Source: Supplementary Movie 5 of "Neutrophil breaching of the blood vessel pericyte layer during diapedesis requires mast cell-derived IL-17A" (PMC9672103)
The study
The authors use confocal intravital microscopy in anaesthetised mice to follow neutrophils as they cross the layers of the venule wall (endothelial cells, then pericytes) during acute inflammation, and ask whether perivascular mast cells influence this.

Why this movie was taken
It is part of the basic description in mice with mast cells present. It shows a post-capillary venule in the cremaster muscle of a LysM-EGFP-ki; α-SMA-RFPcherry-Tg mouse, given TNF (300 ng) locally 2 h before imaging. Neutrophils are green (bright GFP), pericytes and smooth muscle cells magenta (RFP), endothelial junctions dark blue (anti-CD31 antibody) and mast cells cyan (anti-CD117 antibody). Tissue macrophages can be dimly green and can take up the antibodies. It is a single panel, opening on a labelled overview (scale bar 20 µm) and ending on a closer view (scale bar 10 µm); the paper describes an interstitial view, from the tissue side. Selected neutrophils are tracked; thin white lines appear to be their tracks. The clock reads 01:47 at the end, probably h:min; frame interval not given.

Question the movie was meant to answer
Where do neutrophils cross the pericyte layer into the tissue, and how are these sites arranged relative to each other and to mast cells?

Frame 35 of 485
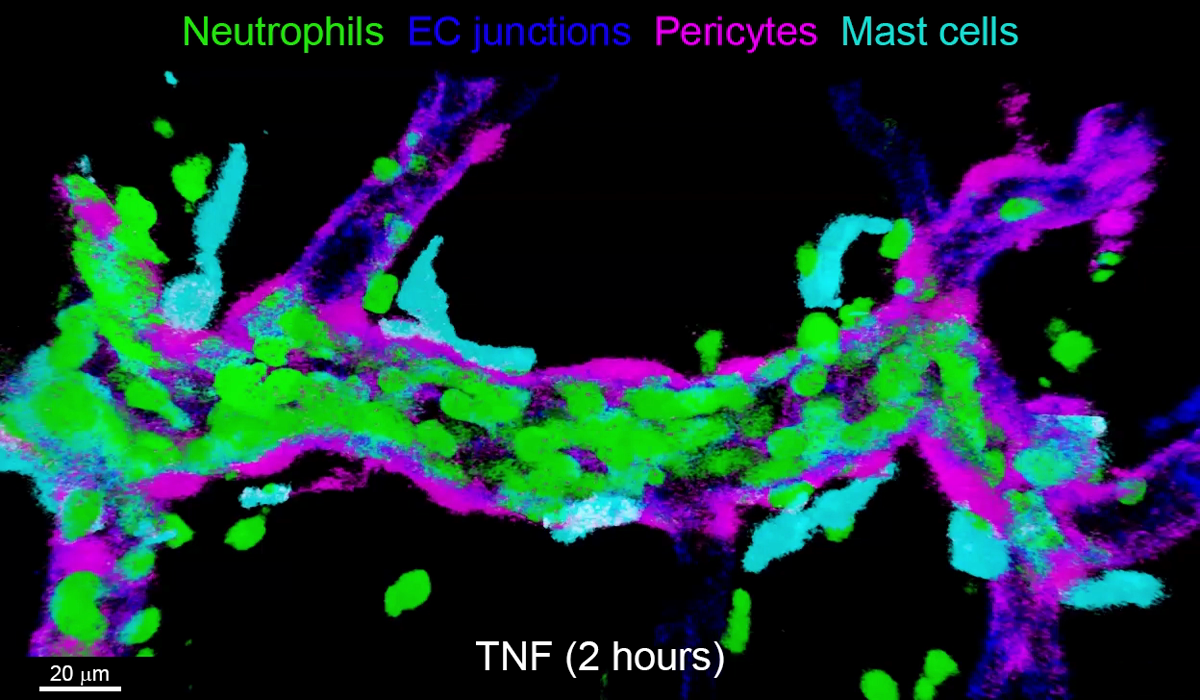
A post-capillary venule, the main exit for neutrophils in inflamed tissue, is being filmed about two hours after TNF. Its wall is an endothelial tube joined at CD31-rich junctions, wrapped by a discontinuous sheath of α-SMA-expressing pericytes, with CD117-labelled mast cells in the surrounding tissue. From other work, TNF makes endothelium display selectins, ICAM-1 and chemokines, so neutrophils roll, arrest and pass mainly between endothelial cells. They then crawl beneath the endothelium along pericytes until they find a gap. The experiment probes this last step: whether exits are scattered or shared, and whether they lie near mast cells.

Recruitment is already well advanced: GFP-bright neutrophils crowd the main venule and its junctions, while far fewer lie in the interstitium, so some have probably already crossed. One neutrophil projects outward where the pericyte layer thins between two thicker stretches, perhaps an exit site, though a still cannot show its direction. Several elongated mast cells lie against or close to the wall, some with neutrophils beside them. The diffuse CD117-channel signal over the vessel may include antibody taken up by macrophages, so only the discrete, solid bodies are confidently mast cells. Which neutrophils are luminal and which lie beneath the endothelium cannot be resolved here.

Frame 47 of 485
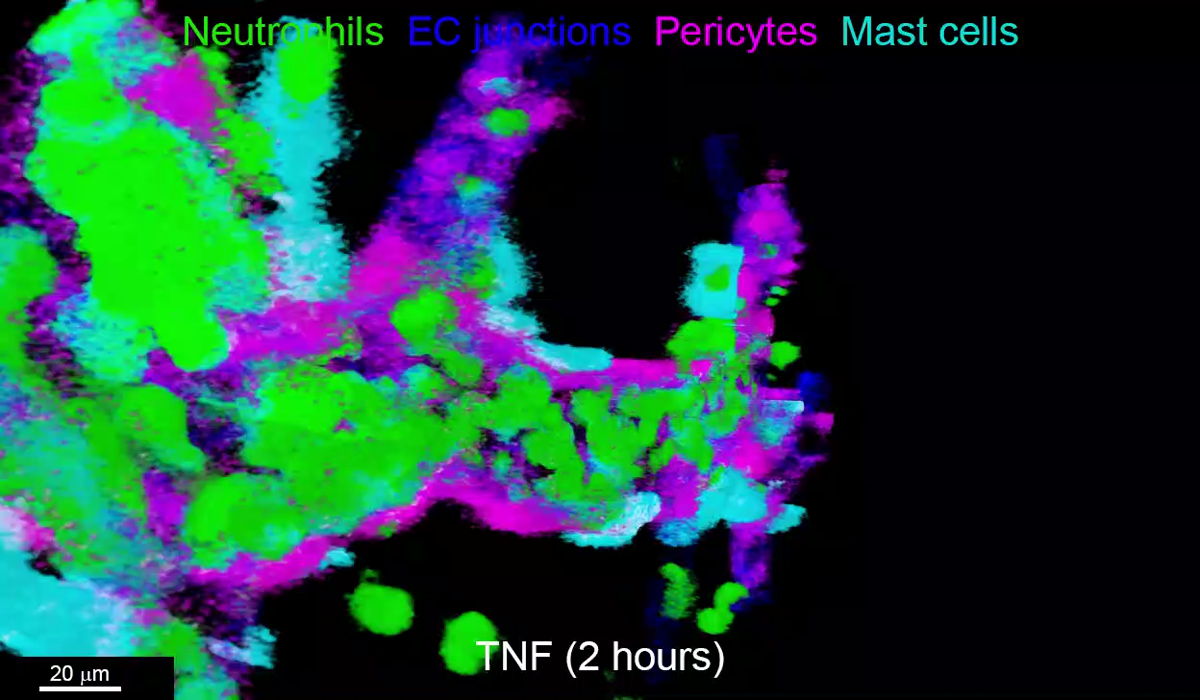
The neutrophils, pericytes and mast cells did not visibly change. The reconstructed tissue is being turned, so neighbouring cells shift together. The apparently huge neutrophil mass in the nearer branch is perspective and overlap, not swarming or new recruitment.

The second angle does help with anatomy. The mast cell along the venule's lower edge keeps its place against the pericyte layer, and the one near the far branch point keeps neutrophils close by, which supports genuine perivascular positions, although overlap cannot prove contact. Several neutrophils below the venule remain clear of the wall, so they are probably truly interstitial and crossed before this view. Neutrophils still crowd the main venule, consistent with a large pool yet to exit, but their layer remains unresolved. The neutrophil noted earlier as projecting through thin pericyte cover merges with its neighbours at this angle, so that possible exit site is neither supported nor ruled out.

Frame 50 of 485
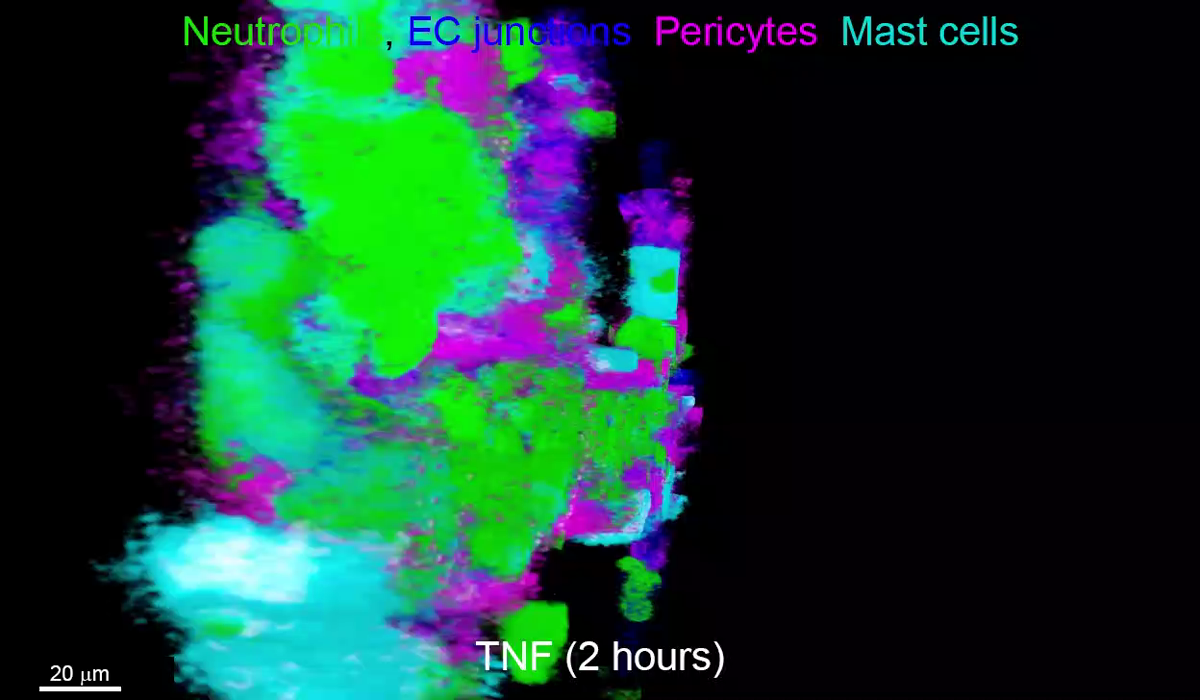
The neutrophils, pericytes and mast cells show no behaviour of their own here. The same reconstructed tissue is swung until the main venule is seen nearly end-on, so its apparent shortening is not vessel constriction, and neutrophils have not newly gathered.

The turn does test which cells are really neighbours. The mast cell near the far branch point still has a small GFP-positive body over it and a neutrophil just below, so close association is more likely than chance overlap, though contact remains unproven. On the near side, rounded bodies carry GFP mixed with CD117-channel signal, unlike the purely GFP-bright neutrophils. They could be vessel-associated neutrophils carrying extra signal from antibody or bleed-through, or macrophages with dim GFP that took up antibody; perspective enlarges them, so size cannot decide. Either way they should not be counted as mast cells when judging exit sites. No neutrophil can be seen crossing the pericyte layer yet.

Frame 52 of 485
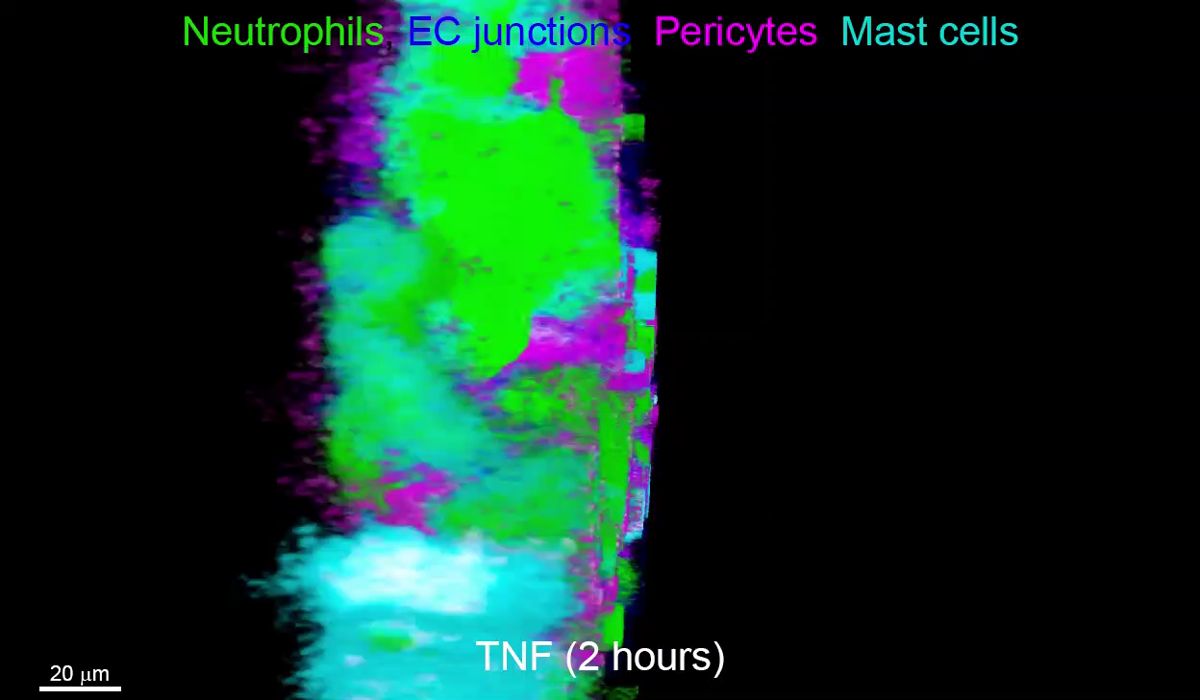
The neutrophils, pericytes and mast cells again show no movement of their own. The same reconstructed tissue has been turned further, until the far venule wall and its neighbours are squeezed into a thin edge, so the pericyte layer has not contracted and neutrophils have not left.

Close to the viewer, the strongly CD117-labelled body, probably a mast cell, keeps its place beside a patch of α-SMA-positive pericyte, with the body of mixed GFP and CD117-channel signal on the patch's other side. That arrangement fits a perivascular position but does not prove contact. A small GFP-positive spot stays within the CD117-bright outline after the turn. It could be a neutrophil lying against the cell, or GFP signal from another depth. Near the far branch point, mast cell and neutrophil signals now overlap too much to strengthen the earlier case for close association. No pericyte gap or crossing neutrophil can be identified at this angle.

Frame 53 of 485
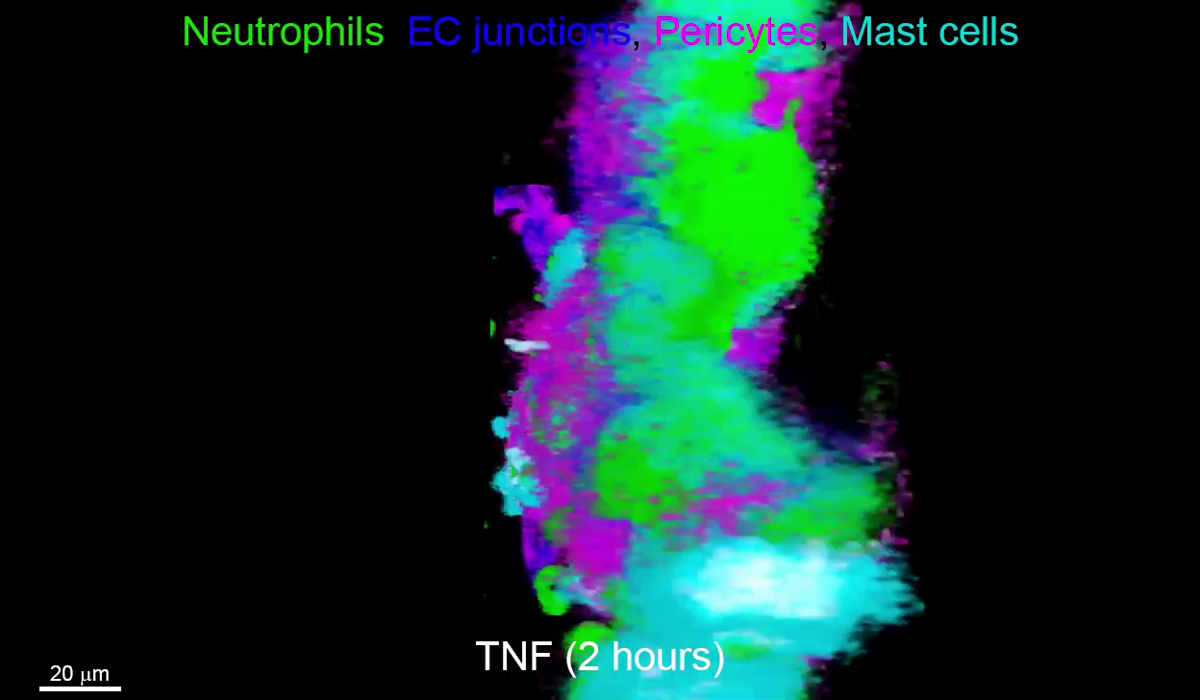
The neutrophils, pericytes and mast cells again show no behaviour of their own. The tissue has been turned past edge-on, so the wall that was a thin edge opens into a pericyte-rich face with CD31 signal mixed through it. Neither the pericytes nor the junctions have expanded.

In this profile, several small, solid CD117-labelled bodies sit along the outer margin of the α-SMA layer. They are probably mast cells or parts of them, which would fit a perivascular position, though antibody-loaded macrophages cannot be excluded. A curved GFP-bright neutrophil also lies at that margin, lower down near the large mast cell. It may be outside the pericytes, but whether it crossed there is unknown. The mixed GFP and CD117-channel bodies keep their rounded outlines and mixed signal, which makes chance overlap less likely. That leaves vessel-associated neutrophils with extra signal, or macrophages, and this angle cannot separate them. Small GFP specks within the pericyte sheet could be neutrophils beneath it showing through, but no gap or crossing is resolved.

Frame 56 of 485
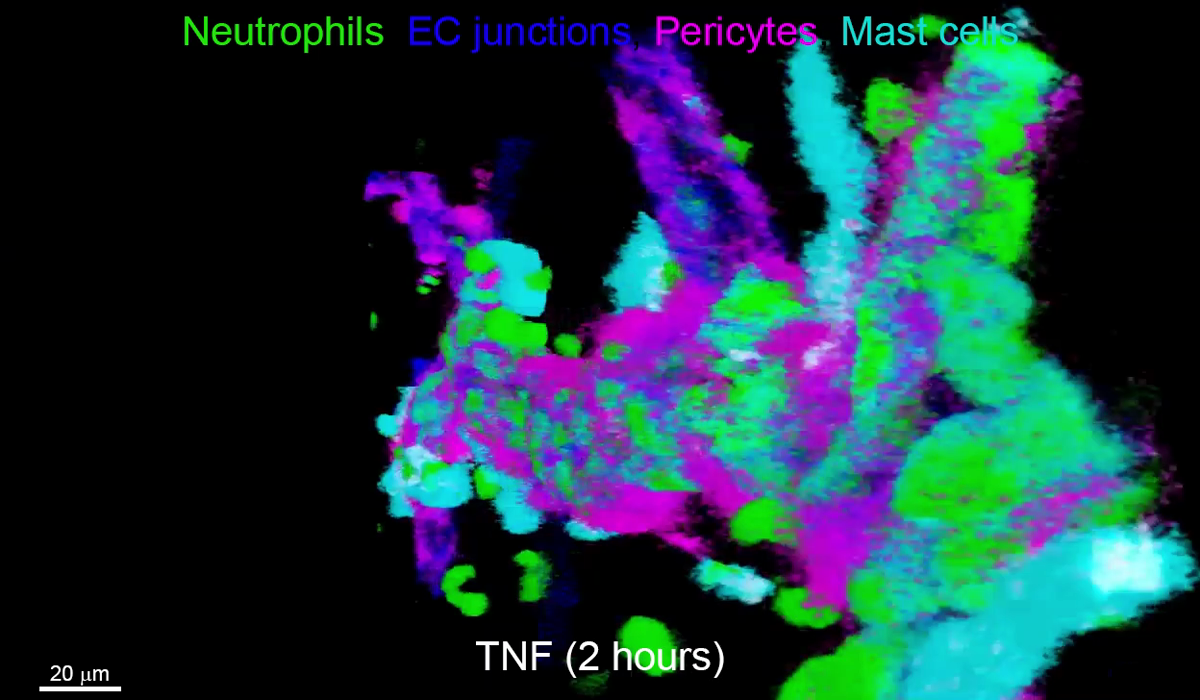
The neutrophils, pericytes and mast cells still show no movement of their own. Further rotation spreads the main venule lengthwise again, so its apparent elongation is not dilation and no neutrophils have arrived.

This view settles some positions. The curved neutrophil that seemed to lie at the pericyte margin now stands clear of it, with other separate GFP-bright cells nearby, so these neutrophils are probably interstitial and already across the wall. A block-shaped CD117-labelled body at the venule's far end, probably a mast cell, has several neutrophils over and beside it, which favours close association without proving contact. Another, elongated mast cell reaches away from the wall, with only one end near the α-SMA layer, so mast cells are not all flattened along the venule.

Many small GFP-bright cells show among the pericyte signal. Some may be crawling beneath the sheath, but a still view cannot separate them from luminal or outer cells, and no crossing is resolved.

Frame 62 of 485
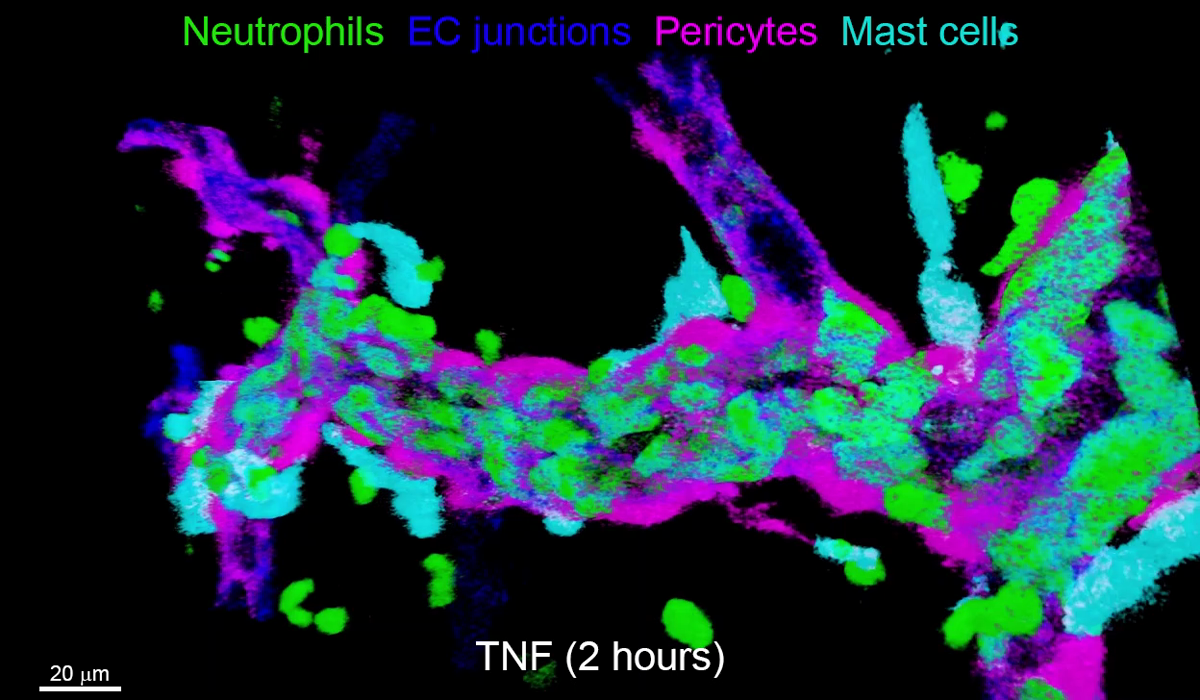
The neutrophils, pericytes and mast cells still show no movement of their own; the turn continues until the main venule lies at nearly full length, with α-SMA-positive pericytes along both margins and crowded neutrophils between them. The reconstruction may be cut open here, exposing the vessel interior: pericyte signal is sparse down the middle and a side branch shows a dark, lumen-like core. Many of the crowded cells are therefore probably luminal or just beneath the endothelium.

Most of these neutrophil-sized cells carry GFP mixed with CD117-channel signal, whereas cells clear of the wall are mostly purely GFP-bright. The mixed bodies on the near side are therefore probably vessel-associated neutrophils enlarged by perspective rather than macrophages, with the extra signal perhaps from circulating antibody or bleed-through.

The block-shaped mast cell at the far branch is actually a curved band. One end meets a rounded neutrophil beside the wall and another touches its outer side, while the neutrophils below are now separated from it by a gap. No crossing is visible.

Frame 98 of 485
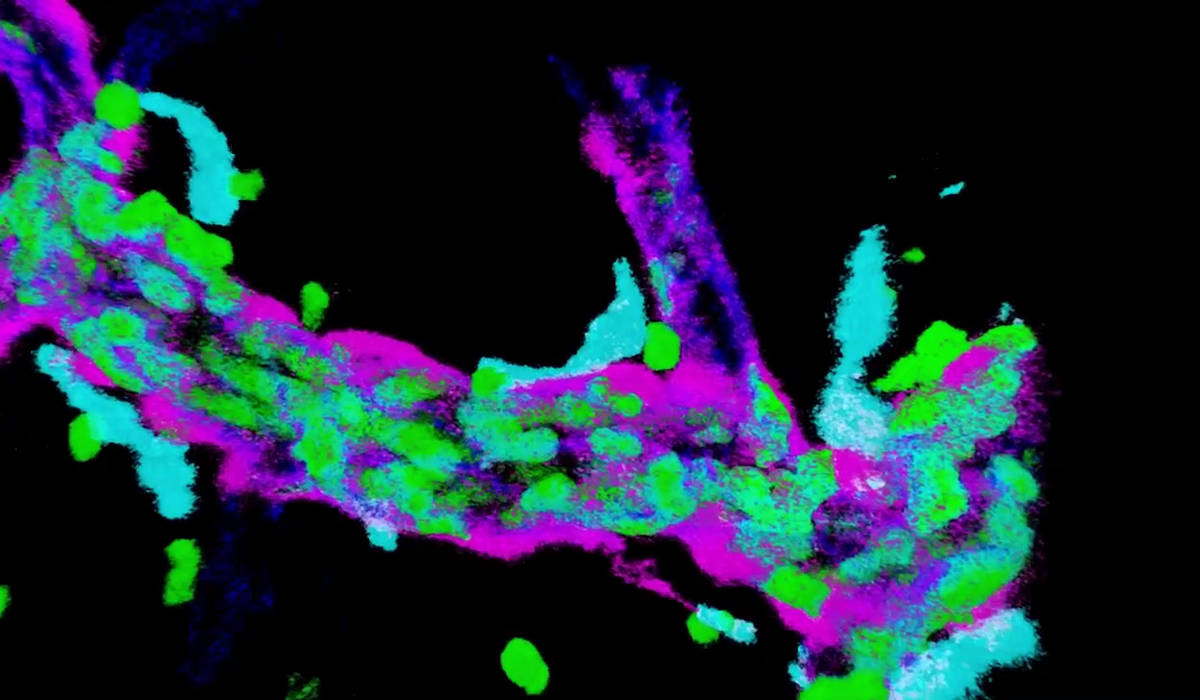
The neutrophils, pericytes and mast cells show no behaviour of their own here. The reconstruction is turned and brought closer, and cells keep their shapes and neighbours, so no crossing has occurred.

The view does help with identity. The large near-side bodies of mixed GFP and CD117-channel signal now look about the same size as the cells packed in the main venule, which supports the reading that they are vessel-associated neutrophils enlarged by perspective. A companion movie of what appears to be the same venule shows the same split: mixed signal in the cells within the vessel, pure GFP in those outside it.

One mast cell runs along the pericyte layer with a pointed process rising beside the side branch, and a purely GFP-bright neutrophil remains between that process and the branch base. Near the far branch point, several purely GFP-bright neutrophils line the venule margin where α-SMA signal is thin, close to the curved mast cell. This could be a shared exit region, but only tracking can show whether they cross there.

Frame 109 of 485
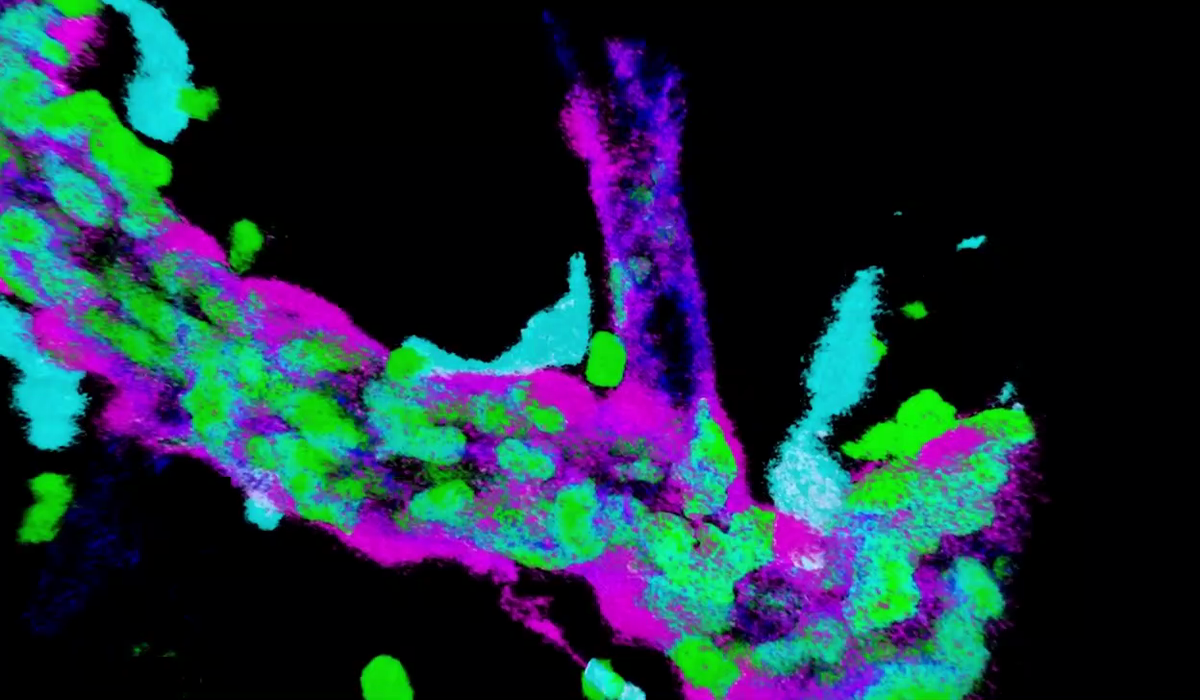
The neutrophils, pericytes and mast cells again show no movement of their own. The view only closes in and tilts on the region around the side branch, and neighbouring cells keep their arrangement, so neutrophils have neither left nor crossed.

The closer view shows a strongly CD117-labelled mast cell standing away from the wall in the angle beside the side branch. It narrows to a rounded base that meets the vessel. That base is paler and speckled, with other signal mixed in, so it may be a second cell, possibly an antibody-loaded macrophage, rather than the mast cell's own foot. A small GFP-positive spot stays on the mast cell's flank, which could be part of a neutrophil touching it.

Just beyond the base, purely GFP-bright neutrophils lie along the outer side of an α-SMA-positive patch, while mixed-signal cells lie inward. These outer cells have probably passed the pericytes, making this a second candidate exit region near a mast cell, though no crossing is seen.

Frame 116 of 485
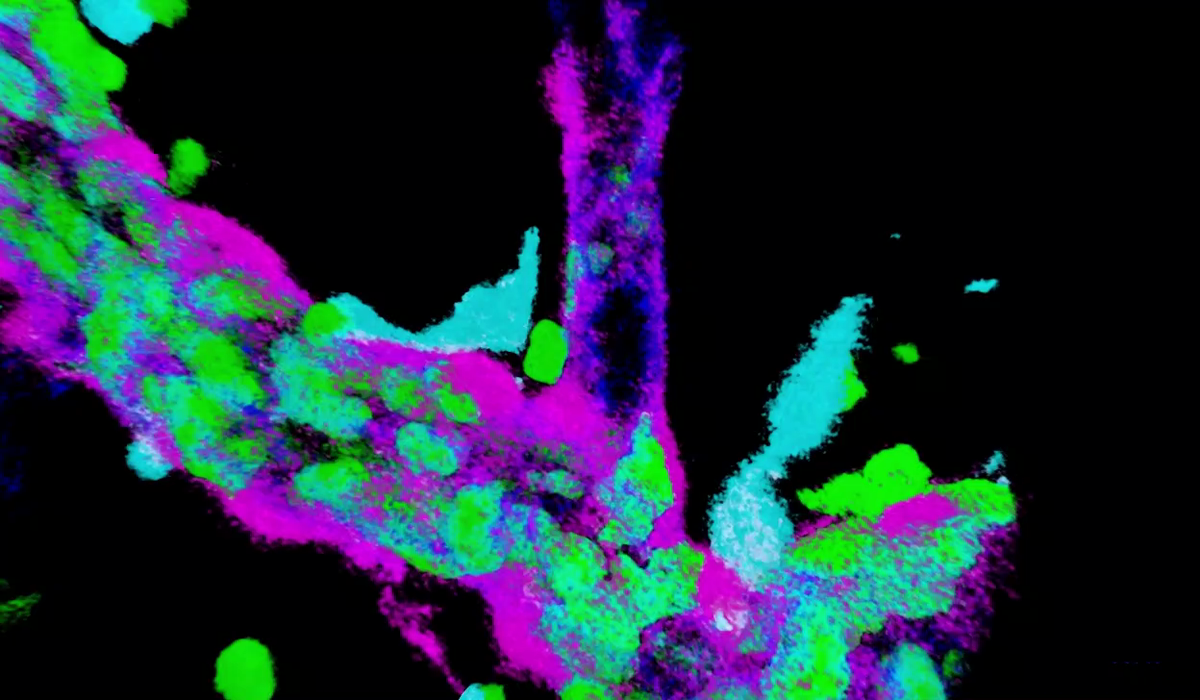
The neutrophils, pericytes and mast cells still show no movement of their own. The view keeps closing in on the side-branch region with a slight tilt, and every cell keeps its shape and neighbours, so the drift along the venule is not crawling.

The arrangement that holds through the tilt is useful. The mast cell stretched along the pericyte layer has a GFP-bright neutrophil at each end: one where its far tip meets the wall, and one in the narrow space between its raised process and the side branch. The second is smooth, rounded and outside the α-SMA signal, so it has probably already crossed. This angle between the vessels is therefore a plausible exit region beside a mast cell, though the neutrophil could have crossed elsewhere and moved there.

By contrast, the mixed-signal cell at the mouth of the side branch stays inside a continuous α-SMA margin, so it is probably still luminal or beneath the pericytes. No crossing is seen.

